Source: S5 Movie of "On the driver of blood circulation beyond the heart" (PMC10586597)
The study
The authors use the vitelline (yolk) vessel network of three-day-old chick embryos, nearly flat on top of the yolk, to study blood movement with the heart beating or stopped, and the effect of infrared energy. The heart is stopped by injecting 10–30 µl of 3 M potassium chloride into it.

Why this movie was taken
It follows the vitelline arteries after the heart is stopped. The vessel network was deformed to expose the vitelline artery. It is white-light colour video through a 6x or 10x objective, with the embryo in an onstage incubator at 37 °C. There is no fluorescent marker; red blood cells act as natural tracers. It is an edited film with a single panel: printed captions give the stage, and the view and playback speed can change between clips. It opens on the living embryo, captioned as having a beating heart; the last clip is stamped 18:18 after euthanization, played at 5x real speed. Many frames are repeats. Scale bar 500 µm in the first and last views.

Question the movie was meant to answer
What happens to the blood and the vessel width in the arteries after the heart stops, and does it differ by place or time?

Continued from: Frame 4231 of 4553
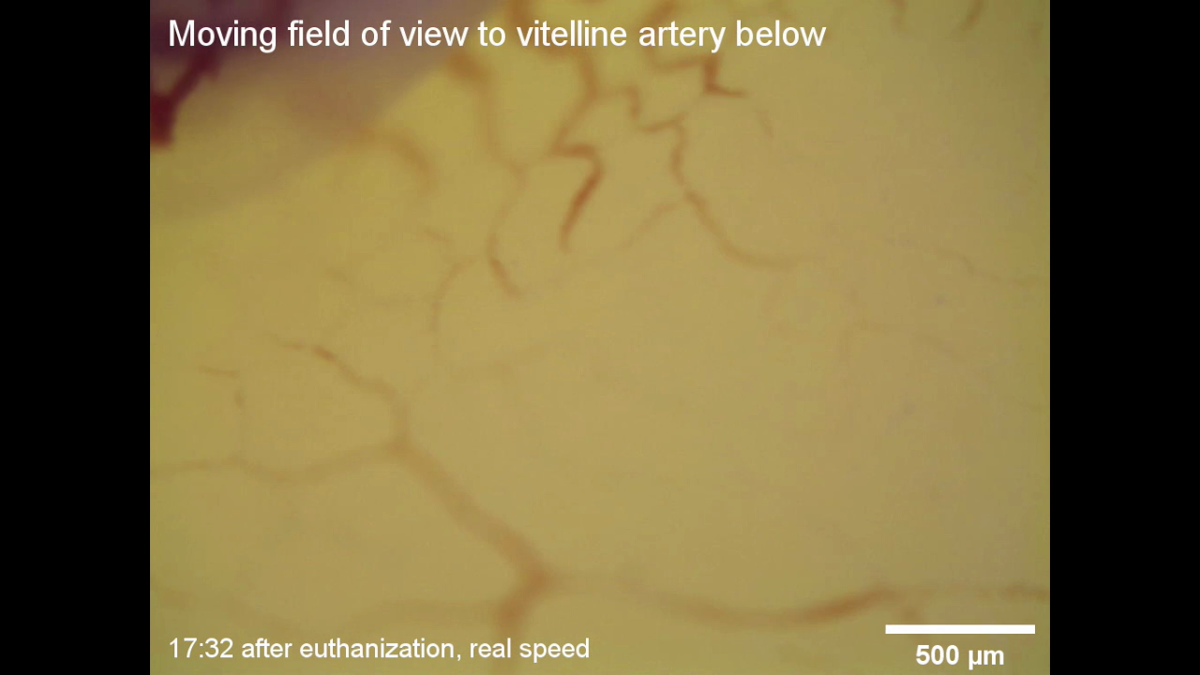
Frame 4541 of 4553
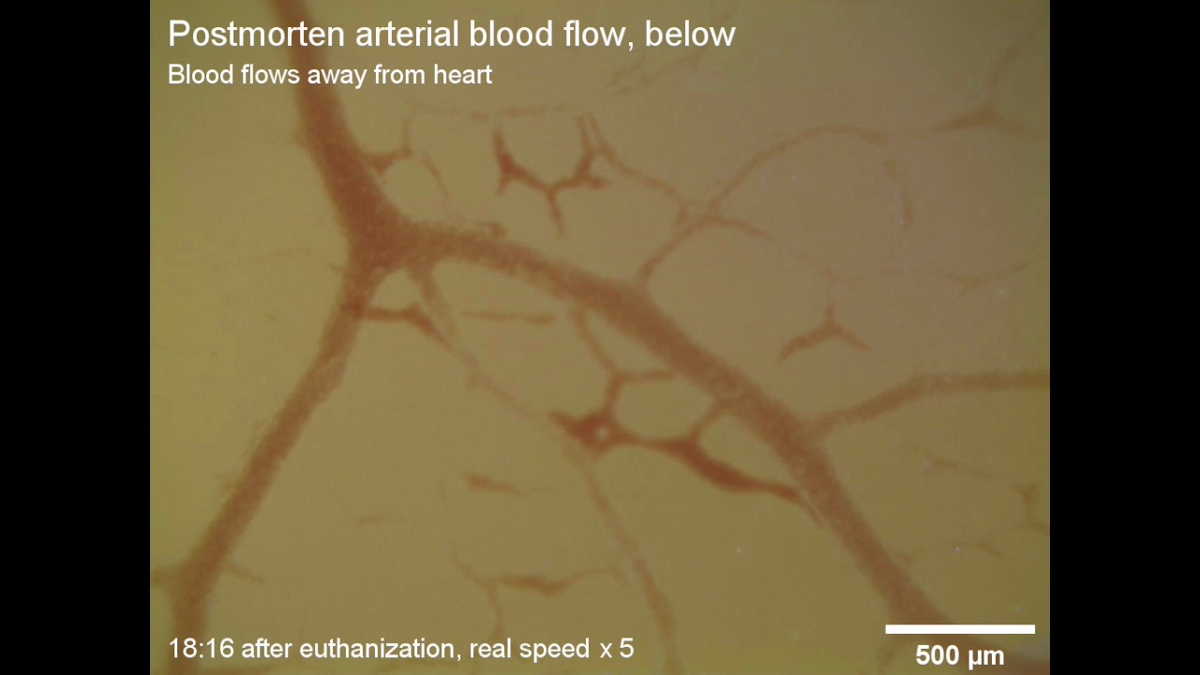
The first arterial territory has partly refilled, 18 min after arrest. The fork, the thin branch between its limbs and the flanking stalled segments match in shape, so this is the same place. The trunk absorbs about half as much again as at its palest, around 14 min, and the limb that had been most depleted about half as much again at 17:34 and nearly twice as much by 18:16. The outer part of the thin branch and a branch off the second limb also hold more cells. The stalled segments are no darker, so lighting does not explain this.

From about 17:50 to 18:16 red cells move outward, away from the heart, in the trunk and both limbs, at about 20–30 µm/s. This supports the caption, and it is faster than the few µm/s of the minutes before. Blood therefore enters through the trunk from nearer the heart. The trunk is about 120–140 µm wide and the limbs about 90–105 µm, so flow has quickened without further marked narrowing. The smoother blood at 17:34 is mainly softer focus.

Across the movie, narrowing is largely over by 5 min, whereas flow continues, reverses branch by branch and ends outward everywhere it could be followed here. Residual pressure or wall recoil from the first minutes explains this late flow less easily; settling, movement of the preparation or another drive remain possible.

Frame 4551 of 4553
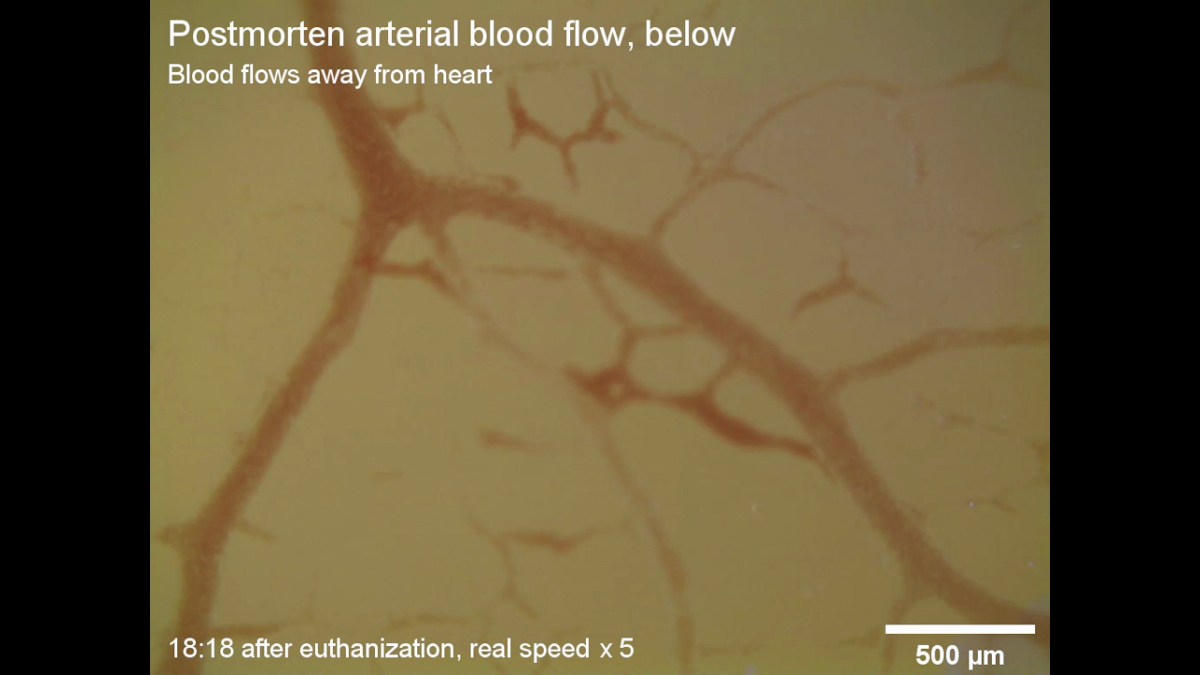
The arterial network did not measurably change over these last 2 s. The whole network slides together, which brings the limbs' next forks further into view. The trunk stays about 120–140 µm wide and the limbs about 90–105 µm, all still filled with a loose suspension of red cells. Wall recoil or constriction, if it continues, is too slow to show in this time. The outward drift seen just before cannot be retested in this pair of views, because the grain moves with the view and softens slightly.

The short, dense segment beside the junction adds one detail: where it meets a limb it stays visible as a darker patch within the limb's edge, in both views. It probably overlaps the artery there rather than opening freely into it, which could help explain why its blood stays trapped while arterial blood drifts past. The thin branch between the limbs remains faint near its middle but better filled farther out, so red cells are still unevenly distributed at the end.

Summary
The three-day embryo's heart drives blood through the vitelline arteries into the yolk plexus, and veins return it. In life, the followed arterial trunk is about 190 µm wide and its limbs about 160 µm. For about 30 s after potassium chloride arrest these widths hold, but within the first 10 s one limb already runs backwards into the junction while the other still runs outward. The blood column then narrows, to roughly 130 µm in the trunk by 2:14 and 107 µm by 5 min, and darkens until about 4:15 as branches drain. It then pales. The second limb turns toward the junction at about 4 min and the first turns outward at about 7 min, so blood passes from one limb to the other until about 13 min, when both run outward. The first limb is most depleted at 12–14 min. A second territory, seen in life, has also narrowed and still loses cells between 15:51 and 16:36. By 17:34–18:18 the first territory has partly refilled, with outward flow of 20–30 µm/s through the trunk and both limbs. The driving force remains unidentified.

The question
The movie answers this well in outline. After arrest the arterial blood column narrows by about a third in 2 min and up to 45% by 5 min, then changes little in the trunk (frames 1841–2425). In the second territory one limb falls from about 150 to 90 µm (625 against 3857). Flow differs by place and time: limbs run in opposite directions at 0–3 min and again at about 7–13 min, and all run outward at the end (1521–1841, 2697–3530, 4393–4540). Red-cell displacement supports the captions, except that flow from branches into the thicker vessel was not universal at first: one limb and a side branch ran outward until 2–4 min. Direction in the second territory is unresolved, column width may not equal lumen width, and there is one embryo and no control.

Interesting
1. The trunk, the depleted limb and several side branches hold more red cells at 18 min than at 12–14 min, and late outward flow is several times faster than at 7–14 min. The cells arrive through the trunk, from nearer the heart; I am confident of this, but not of what moves them. The embryo was not followed continuously between 14:47 and 17:33. Levelling the dish and recording without moving it, with pressure measured at both ends, would test settling, handling and residual pressure.

2. Dense plexus segments flank the first artery before arrest, but around the second artery a plexus thinly filled in life becomes a dense network after it. Regressing connections may trap cells early, and other channels collect them as flow fails. I am fairly confident of the packing, although focus differs. Labelling endothelium and perfusing a plasma dye would distinguish closed segments from clots.

3. The artery darkens while narrowing, then pales with less change in trunk width. Cells first enter from a backward-flowing limb, then leave toward the heart and outward. The sequence is clear; a plasma layer is speculative. Labelling plasma and wall together, with and without a smooth-muscle relaxant, would separate cell loss from constriction and passive recoil.

